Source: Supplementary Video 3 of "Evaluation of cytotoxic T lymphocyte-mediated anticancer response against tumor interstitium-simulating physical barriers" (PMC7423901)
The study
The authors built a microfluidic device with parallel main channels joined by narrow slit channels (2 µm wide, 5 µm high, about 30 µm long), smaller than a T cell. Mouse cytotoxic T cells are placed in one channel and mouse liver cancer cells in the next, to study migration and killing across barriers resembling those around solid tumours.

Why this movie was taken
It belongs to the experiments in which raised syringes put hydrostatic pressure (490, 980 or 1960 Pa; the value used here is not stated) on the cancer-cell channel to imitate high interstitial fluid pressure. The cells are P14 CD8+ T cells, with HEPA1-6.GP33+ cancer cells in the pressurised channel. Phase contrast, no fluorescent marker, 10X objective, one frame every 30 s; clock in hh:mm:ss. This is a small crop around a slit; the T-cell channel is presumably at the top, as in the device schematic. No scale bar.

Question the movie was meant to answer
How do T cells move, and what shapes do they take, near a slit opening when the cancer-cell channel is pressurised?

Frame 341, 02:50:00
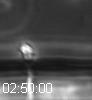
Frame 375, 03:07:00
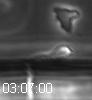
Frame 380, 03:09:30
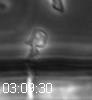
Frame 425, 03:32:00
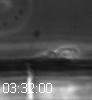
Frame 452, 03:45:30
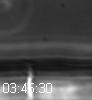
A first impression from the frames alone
A stalled leading protrusion becomes the load-bearing rear anchor of a cell crawling the other way. The frames and notes show a protrusion that entered as the cell's front at about 00:04:00 to 00:05:00 and later stayed fixed in the slit while the body pulled away along the wall, upward and along the wall again. The slit pales as the body stretches and darkens again as it recoils, while the inner end stays in place. A retracting T cell would normally be expected to withdraw a failed protrusion. Here the cell probably rebuilt its polarity around a trapped front, so the former front works as a tether and then a uropod. Paling with stretch suggests that cytoplasm moves reversibly between tether and body. I infer that wedging or integrin adhesion holds the tip.

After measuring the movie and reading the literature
Stuck T cell leaves on a tether
One T cell that pushed its front into a 2-micrometre slit never got through, and during its last 40 minutes there it pulled away several times on a strand still held in the slit before coming free; the paper already shows this 'lollipop' cell, and the deepest part of the strand did not stay in place.

What failed or could not be tested comes first. The inner end did not stay in place by the only measure available: deep slit rows fell to the empty level in 3 of 6 stretches and refilled in 2 of those 3, with 3 stretches leaving them partly dark. The deep signal's link with stretch does not survive detrending (rho -0.32, within the null), so I do not claim that it moves in step with the body. Saturation and the timestamp hide the rows between, so withdrawal and thinning cannot be told apart. Load, adhesion and uropod identity have no test in unlabelled phase contrast.

What is seen, in 1 of 1 cells: a T cell reaches the slit front first with its tail away from the wall and fills it within 30 s, between frames 9 and 10. The slit stays occupied in all 423 frames to 432 and clears at 433. From about frame 353 the body leaves along the wall, upward, and along the wall again, returning to the mouth between pulls. Near the mouth the slit pales in 6 of 6 stretches and darkens again in 5 of 5 before the last. The correlation with distance is -0.70 at zero lag, and -0.61 after detrending without the final pull-out; both lie beyond all shifted controls. A shallower band (rows 64-70) did not pass, and a far-wall control had a weak correlation of very small amplitude.

In Video 2, apparently unpressurised, 4 of 4 failed entries that I followed cleared without a long tether in the frames viewed. The paper reports success in about 0.47 of such attempts, so failure is ordinary. No second pressurised movie exists here.

The source paper already shows the event. Fig. 7b is this cell, and the text describes failed CTLs moving backward with a long sprout, seldom seen without pressure. Fig. 6 gives the computed flow; the Supplementary Figure shows crossing and attacking cells, no tether. What is left as new is a set of slit measurements from one cell. Losing fronts that become retracting edges, entangled protrusions and elongated held rears are known in other leukocytes or conditions.

Best reading, about 70%: the cell crawled away while its failed front was still held in the slit, and the old front trailed as it came free. That the front became the rear is supported by geometry only. Passive pushing by outflow and an exchange of occupants during a collision remain possible.

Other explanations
(a) Passive ejection by slit flow, cell held by its plug: about 15%. For: the computed flow is about 14 mm/s in the slit at 1960 Pa, falling steeply at the mouth (Fig. 6b), and the pressure here is unstated. Against: varied directions, returns to the mouth, shape changes. One dark speck lingers in front of the slit in much of frames 415-433 and drifts from (36,29) to (46,5) by frame 444 after release: one speck, unknown height and adhesion. (b) Occupant exchanged during a collision: about 10-15%. For: overlapping cells at frames 65, 155, 316-320 and 349-351. Against: no empty frame; but a swap within 30 s would not show one. (c) Optical artefact: under 5% for occupancy (a cell on the wall in frames 4-8 does not darken the slit; the slit stays dark with the body far away), about 20% for the deep rows, which border saturated pixels. (d) The deep strand thins below detection rather than withdrawing: about 40%, not separable.

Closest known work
Nearest: PMC7423901 (source, passages and Fig. 7b opened): same cell, failed transit, backward movement, long sprout. Left as new: only the slit measurements (unbroken occupancy, near-mouth paling with stretch, deep clearing in 3 of 6 stretches), from one cell. PMC10150694 (passages read): neutrophils with competing fronts stretch, one front stalls and becomes a retracting edge; differs in cell type, full retraction, no pressure. PMC7265309 (passages read): dendritic cells retract loser protrusions and become entangled without microtubules; differs in needing a drug or depletion. PMC8595366 (passages read): induced front-rear reversal of HL60 cells in channels; no tether. PMC2994845 (passages read): T cells elongated by an attached rear when calpain is blocked; original rear, 2D. PMC11495937 and PMC10431918: abstracts only (reversal of confined cells under fluid force; uropod detachment in neutrophils).

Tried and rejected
My earlier wording that the deep part moves 'in step' with recoil is withdrawn: it stayed clear in frames 379-381 and 406 after the body had recoiled, and its correlation fails after detrending. Drift and duplicates do not explain the signal. Adjacent-wall subtraction left the near-mouth correlation at -0.69. The first distance trace merged with a passing cell at frames 351-352 and 375-378; later tests exclude these. Video 2 kymographs show many entries and exits, so the method sees withdrawal when it happens.

